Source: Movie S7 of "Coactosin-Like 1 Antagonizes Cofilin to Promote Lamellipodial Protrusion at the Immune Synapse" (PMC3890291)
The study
The authors use Jurkat T cells, a human T cell line, to ask what COTL1 does to the actin cytoskeleton when the T cell receptor is stimulated. They lower COTL1 with shRNA and put back either the normal protein or a mutant that cannot bind F-actin.

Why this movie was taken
It is the re-expression condition with normal (wild-type) COTL1, one of four compared (empty vector, shCOTL1, shCOTL1 + wild type, shCOTL1 + mutant). Cells stably expressing GFP-actin were dropped onto glass coated with anti-CD3 antibody, which stimulates the receptor. The panels are not labelled; from the text and their appearance: top left, GFP-actin (green); top right, DIC; bottom left, mCherry (red), which marks transfected cells and is fused to the re-expressed COTL1; bottom right, merge. Confocal, 63x, two planes from the coverglass upward, every 20 s for about 33 min at 37°C. Scale bar 10 µm.

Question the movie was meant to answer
In COTL1-depleted cells given back wild-type COTL1, how do cell shape, spread area and actin behave over time on the anti-CD3 surface?

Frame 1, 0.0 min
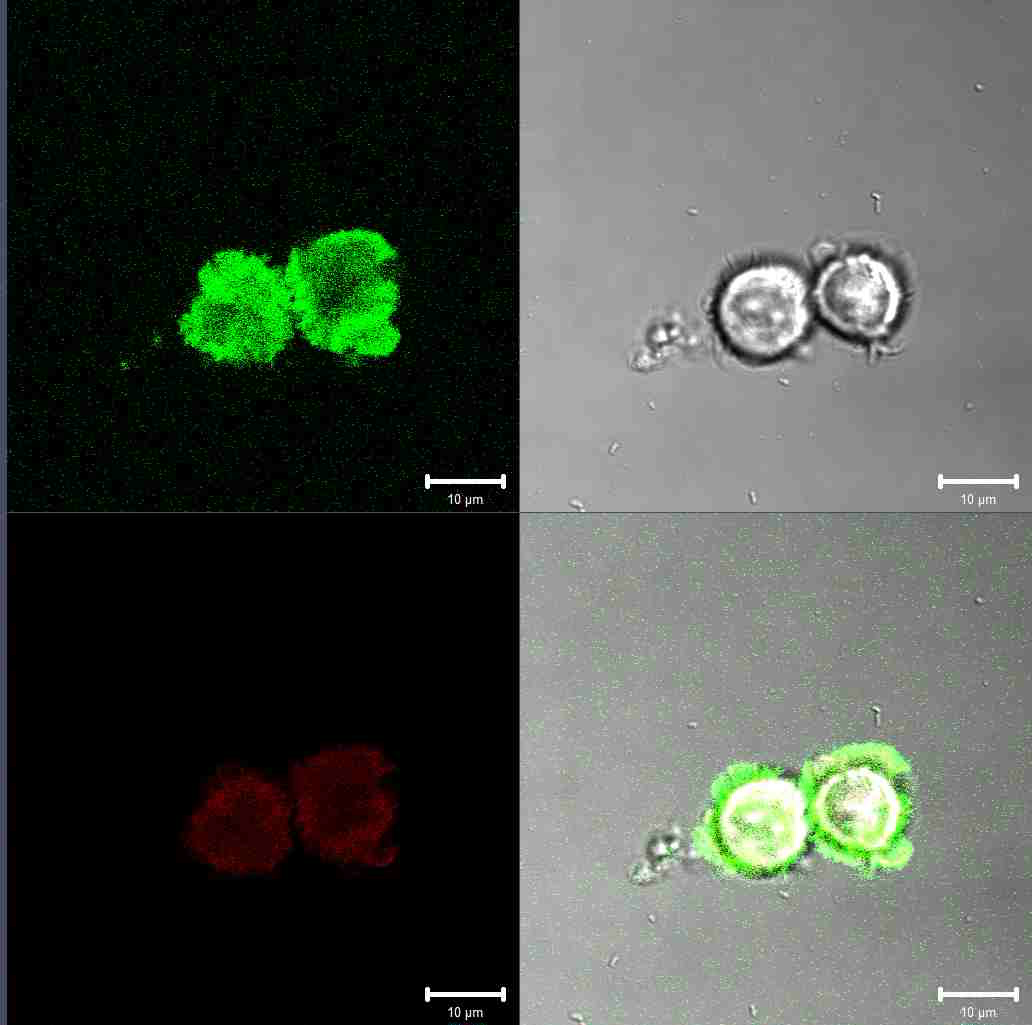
These two Jurkat T cells have landed on anti-CD3 and already begun to spread. In T cells generally, anti-CD3 cross-links the receptor complex, and signalling through Lck, ZAP-70, LAT and SLP-76 reaches Vav, Rac and WAVE2. Arp2/3 then builds branched actin that pushes a thin lamellipodium outward over the glass, while retrograde flow, myosin II and cofilin-driven disassembly pull in and recycle the network. Spread area reflects that balance. COTL1, a small ADF-homology protein, binds F-actin without disassembling it (PMC11260685) and is thought to compete with cofilin for filaments (PMC8256272), so it could protect filaments at the edge. The experiment asks whether restoring it to depleted cells restores protrusion that lasts.

Both cells carry the mCherry fusion, weakly and diffusely, and it reaches into the protruding edge, so both re-express COTL1, although how fully is not shown. Their bodies are still round and tall in DIC, but the GFP-actin footprints extend beyond them as lobed, ragged sheets, roughly 14 µm across in one cell and up to about 17 µm in its neighbour. That larger footprint is dimmer in the middle and actin-rich at its margin, suggesting an early peripheral ring, although saturated signal hides finer differences. The uneven lobes suggest that protrusion is starting locally, before a continuous circular front has formed.

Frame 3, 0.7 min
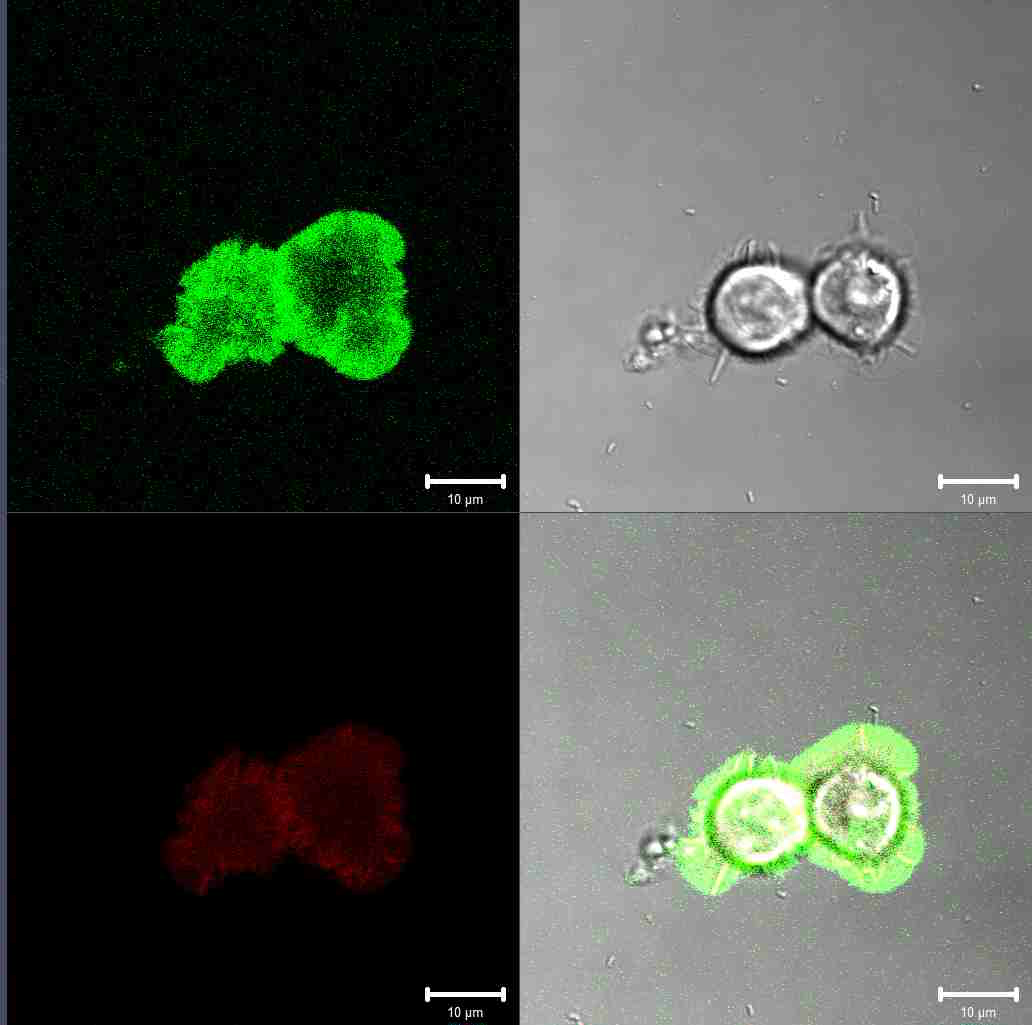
Both cells are spreading fast, and protrusion is outrunning retraction. The larger footprint lengthens from about 17 to 22 µm, its two opposite lobes each advancing about 2.5 µm in 40 s, roughly 0.06 µm/s, a pace typical of actin-driven T-cell spreading. These lobes become smooth and convex, as expected if neighbouring branched networks merge into a lamellipodium, while the flank away from the neighbour stays notched and moves less. Its actin-poor centre is clearer, supporting an early peripheral ring. The other cell stays jagged, pushing mainly one lobe away from its partner, so the two cells differ in how they protrude. Their footprints now meet, which limits growth on that side.

The bodies remain round in DIC, so the new area is thin sheet. Spikes radiate from them, and the mCherry fusion forms faint matching streaks. COTL1 may sit on bundled filaments there, although ridges simply holding more cytoplasm would look similar.

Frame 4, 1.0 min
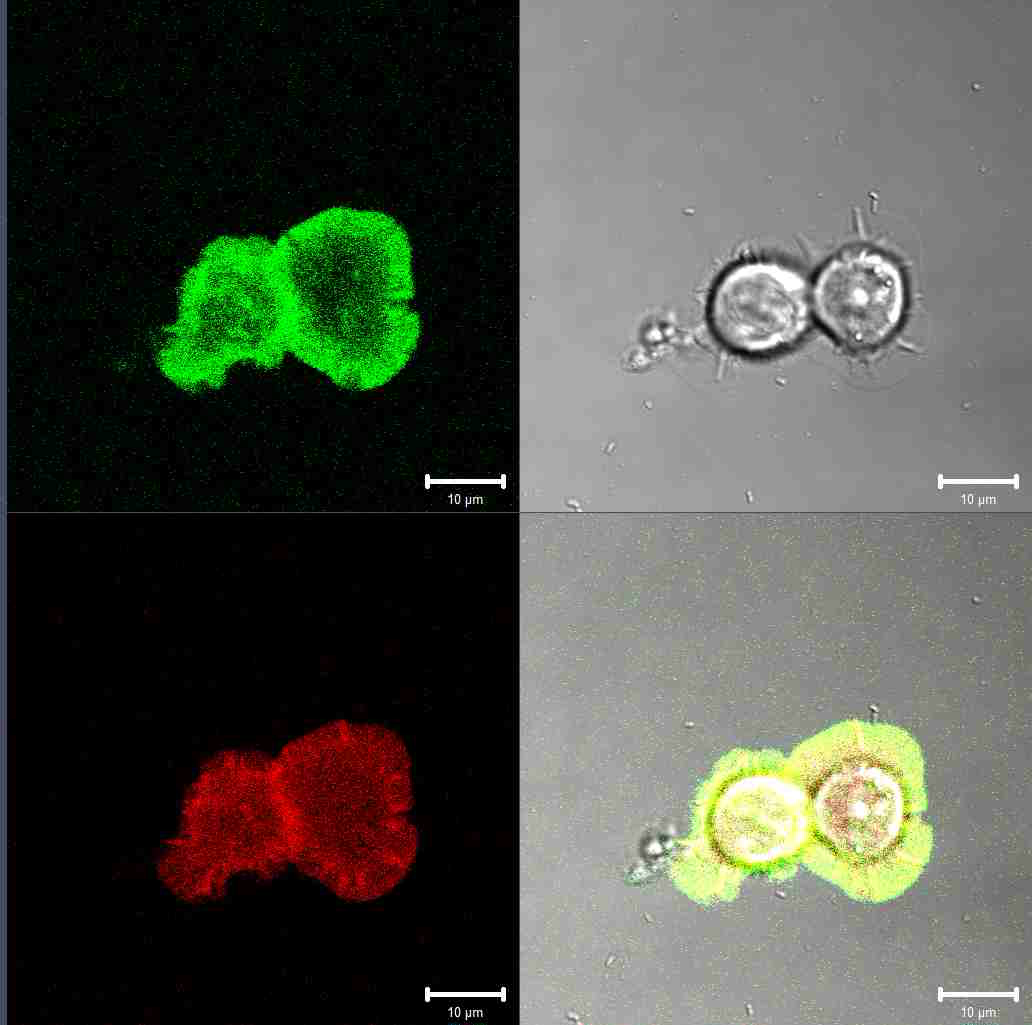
Both cells are still spreading, and actin is becoming more peripheral. The larger cell lengthens from about 22 to 24 µm: one lobe advances about 1.4 µm in 20 s, near its earlier pace, while the opposite lobe slows to less than half that. The lagging flank between them now moves out too, leaving only a narrow cleft, so separate protrusions are joining into a more continuous lamellipodium. Its actin-poor centre widens, probably as branched assembly stays at the edge while central cortical actin disassembles. The smaller cell begins the same change, with a dimmer centre and smoother margin, but still has one dominant lobe.

The mCherry jump is too sudden and uniform for new protein, and background speckle rises with it, so detection settings probably changed. It shows the COTL1 fusion throughout the sheet up to near its edge, with streaks at several spikes. Both fusion and actin are brighter where the cells meet, perhaps simply because their sheets overlap.

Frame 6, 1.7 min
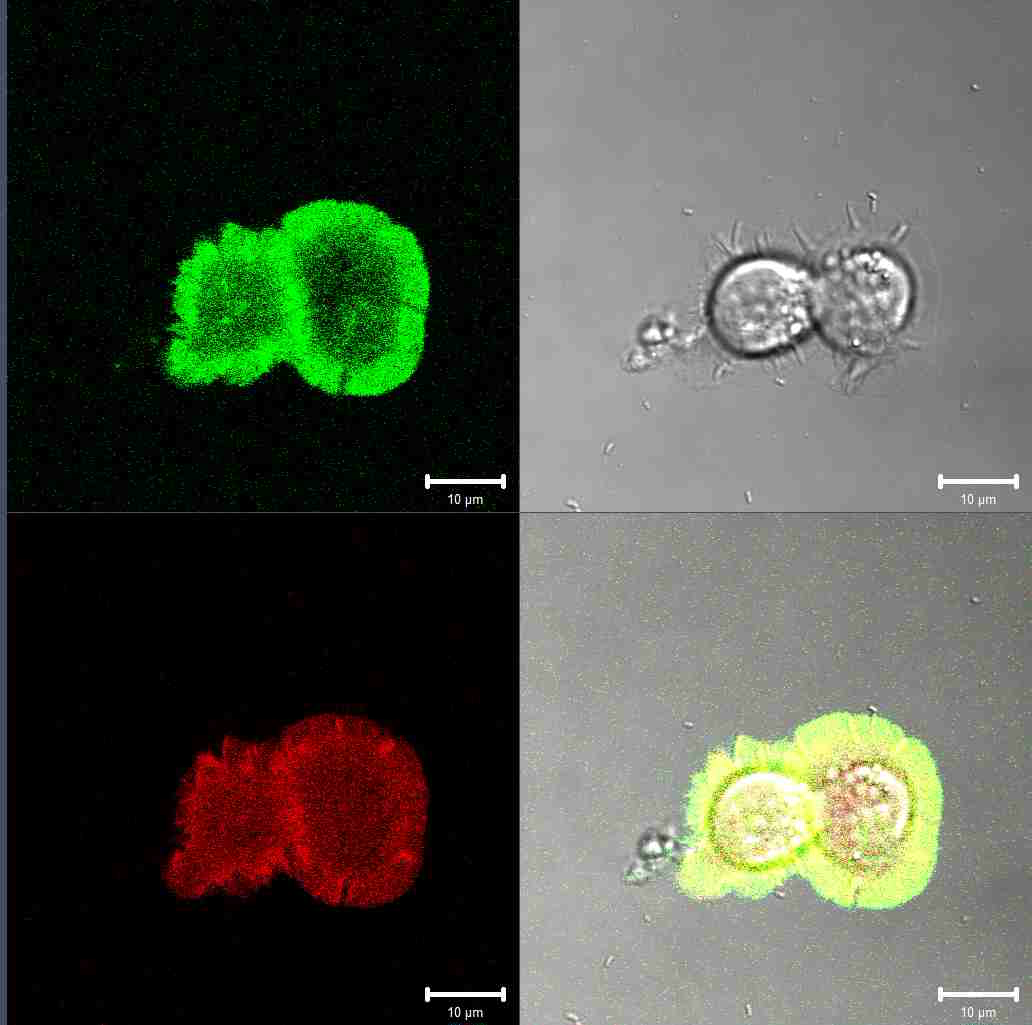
The larger cell's separate protrusions have merged into a nearly complete circular lamellipodium, and spreading is now evening out its shape. Its long axis gains only about 1.5 µm in 40 s, to roughly 25 µm, while the once-lagging flank advances up to about 2 µm. New clefts open in its front by 1.3 min, then fill or narrow to thin seams, so protrusion quickly repairs local gaps. The most persistent cleft lacks both GFP-actin and the COTL1 fusion, suggesting a real break in the sheet. A broad actin rim now surrounds the sparser centre, consistent with sustained edge assembly and central clearance.

The smaller cell redistributes its protrusion: its dominant lobe draws back about 1 µm while the adjacent concave edge fills and the opposite margin pushes out in short teeth. Its own rim is now clear. The COTL1 fusion remains more evenly spread than actin, so much of it is probably soluble. The larger body loses some of its dark DIC outline, perhaps as it begins to flatten, though a focus shift is possible.

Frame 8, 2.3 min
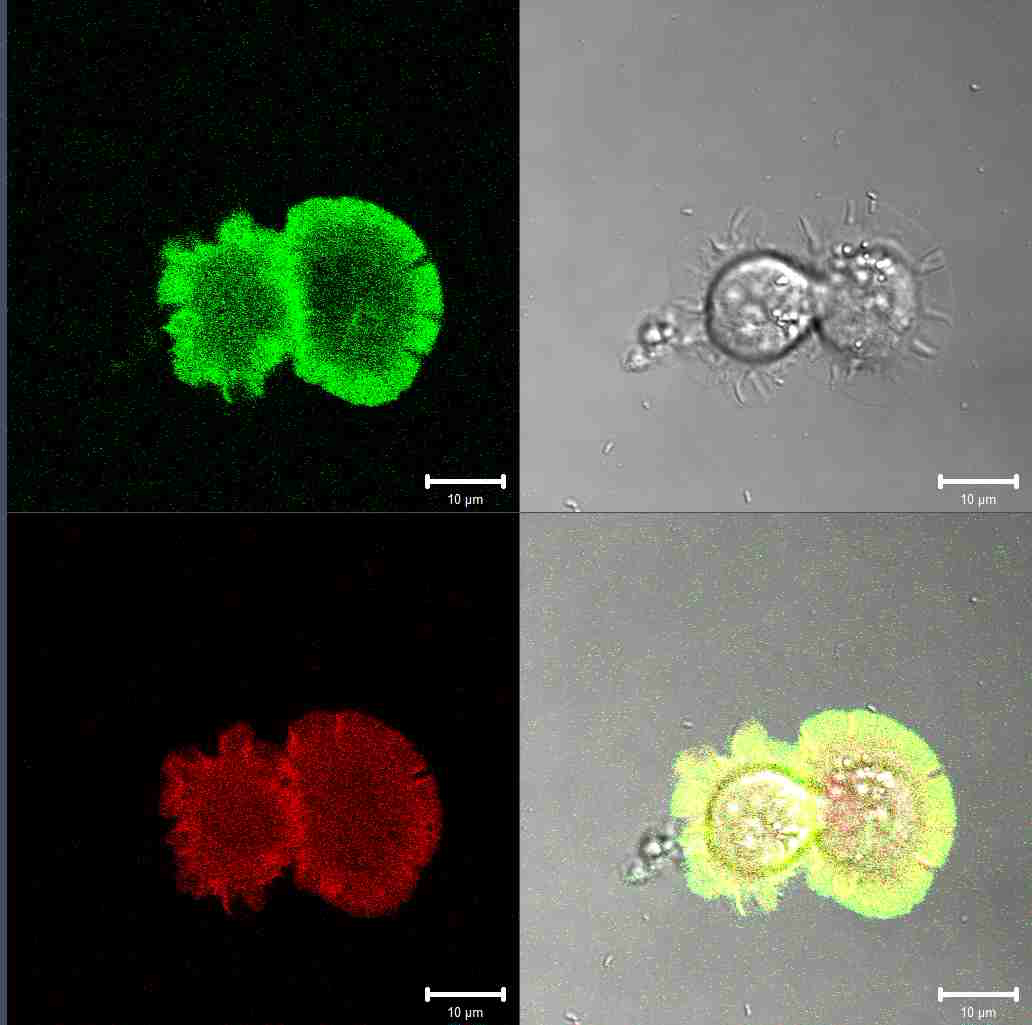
The larger cell is still spreading, and its growth is now led by the flank that once lagged. That flank advances steadily by about 1.9 µm in 40 s, while the long axis reaches about 27 µm, mostly from one end. The actin rim persists as the dim centre widens, so new network is probably still assembling at the edge. The old persistent cleft has closed, but three narrow ones now cut the advancing rim, so gaps keep forming and filling as the front moves. The new clefts lie over DIC ridges, so at least some of the earlier "spikes" are probably folds or cleft margins rather than actin bundles.

Its body loses its sharp DIC outline while its neighbour's stays crisp, which favours flattening over a focus shift.

The smaller cell now spreads proportionately faster, gaining nearly a fifth in area while its neighbour gains less than a tenth. It does so by trading protrusions: its former dominant corner draws back about 2 µm within 20 s, while the flanks on either side push out farther. Its front remains toothed, so protrusion and retraction are still locally uncoordinated despite COTL1 expression.

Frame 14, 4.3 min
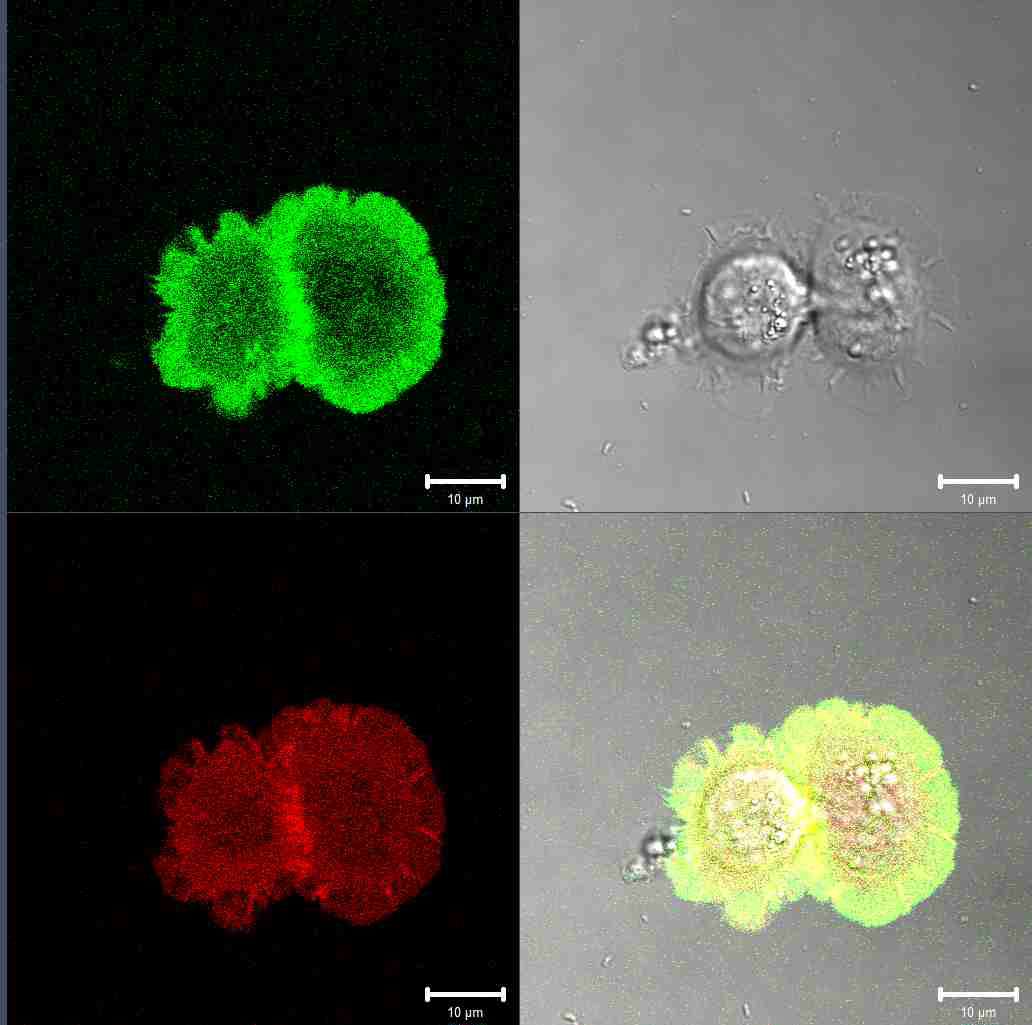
The larger cell is shifting from rapid spreading to near balance between protrusion and retraction. Its long axis gains only about 2 µm in two minutes, to roughly 29 µm, a gain that earlier took 40 s, and the flank that had been leading barely advances. The three clefts there close, while small notches appear elsewhere, so assembly continues at a nearly stationary edge. The actin ring remains complete, probably because edge polymerization now roughly matches retrograde flow and disassembly.

The smaller cell still tests one side after another. A lobe opposite its partner extends about 3 µm by 3.3 min, then loses most of that gain, largely within 20 s. A new lobe forms on an adjacent side by 4.0 min and persists. Its DIC outline softens, suggesting flattening.

COTL1 and actin are strongest along the cell contact, consistent with overlapping sheets. The outer rim is richer in actin relative to COTL1, so the fusion is not selectively concentrated at the front.

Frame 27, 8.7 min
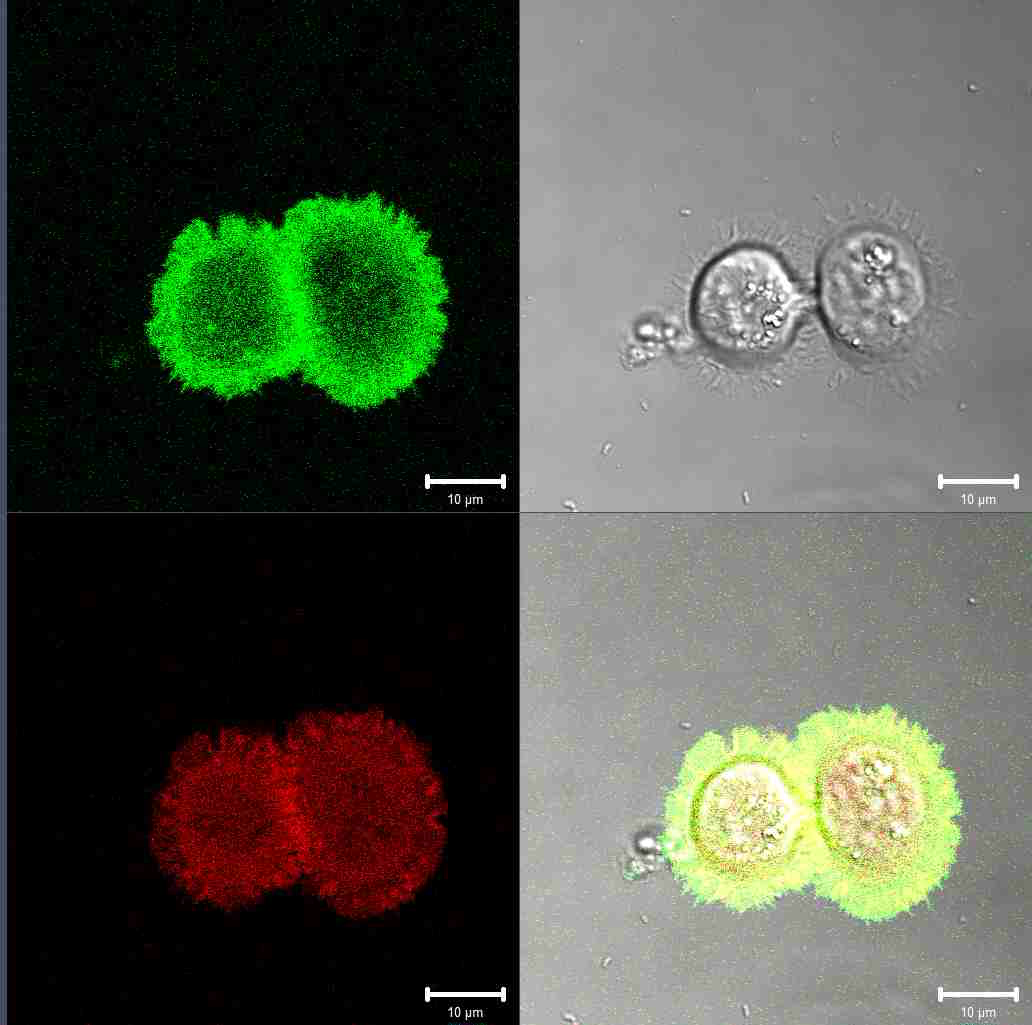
Spreading has largely ended, and both cells now roughly hold their area while the edge keeps remodelling; together they lose only about 5%, nearly all after 7 min. The larger footprint shrinks slightly, from about 29 to 28 µm long, and its smooth lamellipodium becomes scalloped by 5.7 min, then finely toothed from about 7.3 min. Radial projections fringe both cells in DIC. They could be filopodia-like bundles or retraction fibres left where the sheet withdraws; a front no longer advancing makes retraction plausible. The actin ring persists, so assembly probably still replaces network lost to inward flow and disassembly.

The smaller cell makes one more large swap: its recent side lobe withdraws by about 2.5 µm by 5.0 min while a broad lobe pushes out as far opposite its partner by 5.3 min, then is pulled back by 6.0 min. Only then does it become more symmetric: protrusion fills its concave side by 6.7 min, notches reopen at 7.3 min and partly refill, and a broad rim now encloses a dimmer centre.

The bodies draw apart, leaving stretched strands between them while their footprints stay joined, perhaps through cortical tension. Both bodies regain sharp outlines while particles on the glass stay equally sharp, so their earlier flattening was real but transient. COTL1 still fills the sheets and remains brighter at the contact, only slightly less than before.

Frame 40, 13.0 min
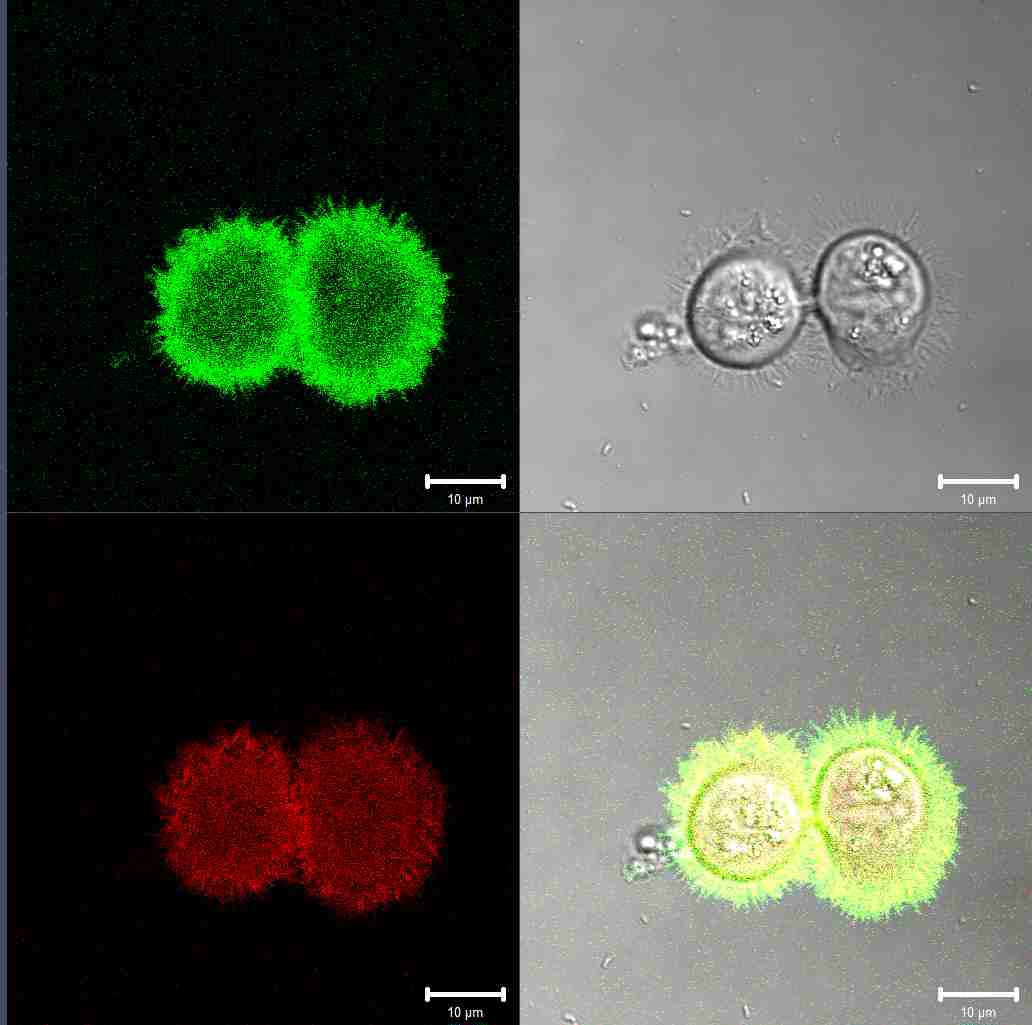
Both cells are near a plateau in which the outer GFP-actin outline loses only about 5% of its area, but the edge changes character. Broad lobes still push out and withdraw until about 12 min: a pointed lobe on the larger cell's free flank and a corner lobe on the smaller cell near 9.3 min, a lobe on the smaller cell's free side at 11.0 min, and further lobes on the larger cell at 11.7-12.0 min. Spikes spread between them and then take over, and by 13.0 min GFP-actin projections roughly 1-2 µm long surround both rounder footprints. Spike tips stay near the former edge while the COTL1-filled sheet shrinks more, by about 9% overall and by almost 2 µm along the larger cell's length. The sheet is therefore beginning to draw back between the spikes, favouring retraction fibres, although actin bundles that grew outward are not excluded.

The actin ring persists and becomes more even, especially in the smaller cell, suggesting that assembly still nearly balances inward flow and loss, now all around the edge. The COTL1 fusion remains spread through both sheets, with faint streaks in the fringe.

The strands between the bodies shrink to one short bridge, although the bodies move no farther apart. Cortical tension may be rounding the cells while their adherent sheets hold.

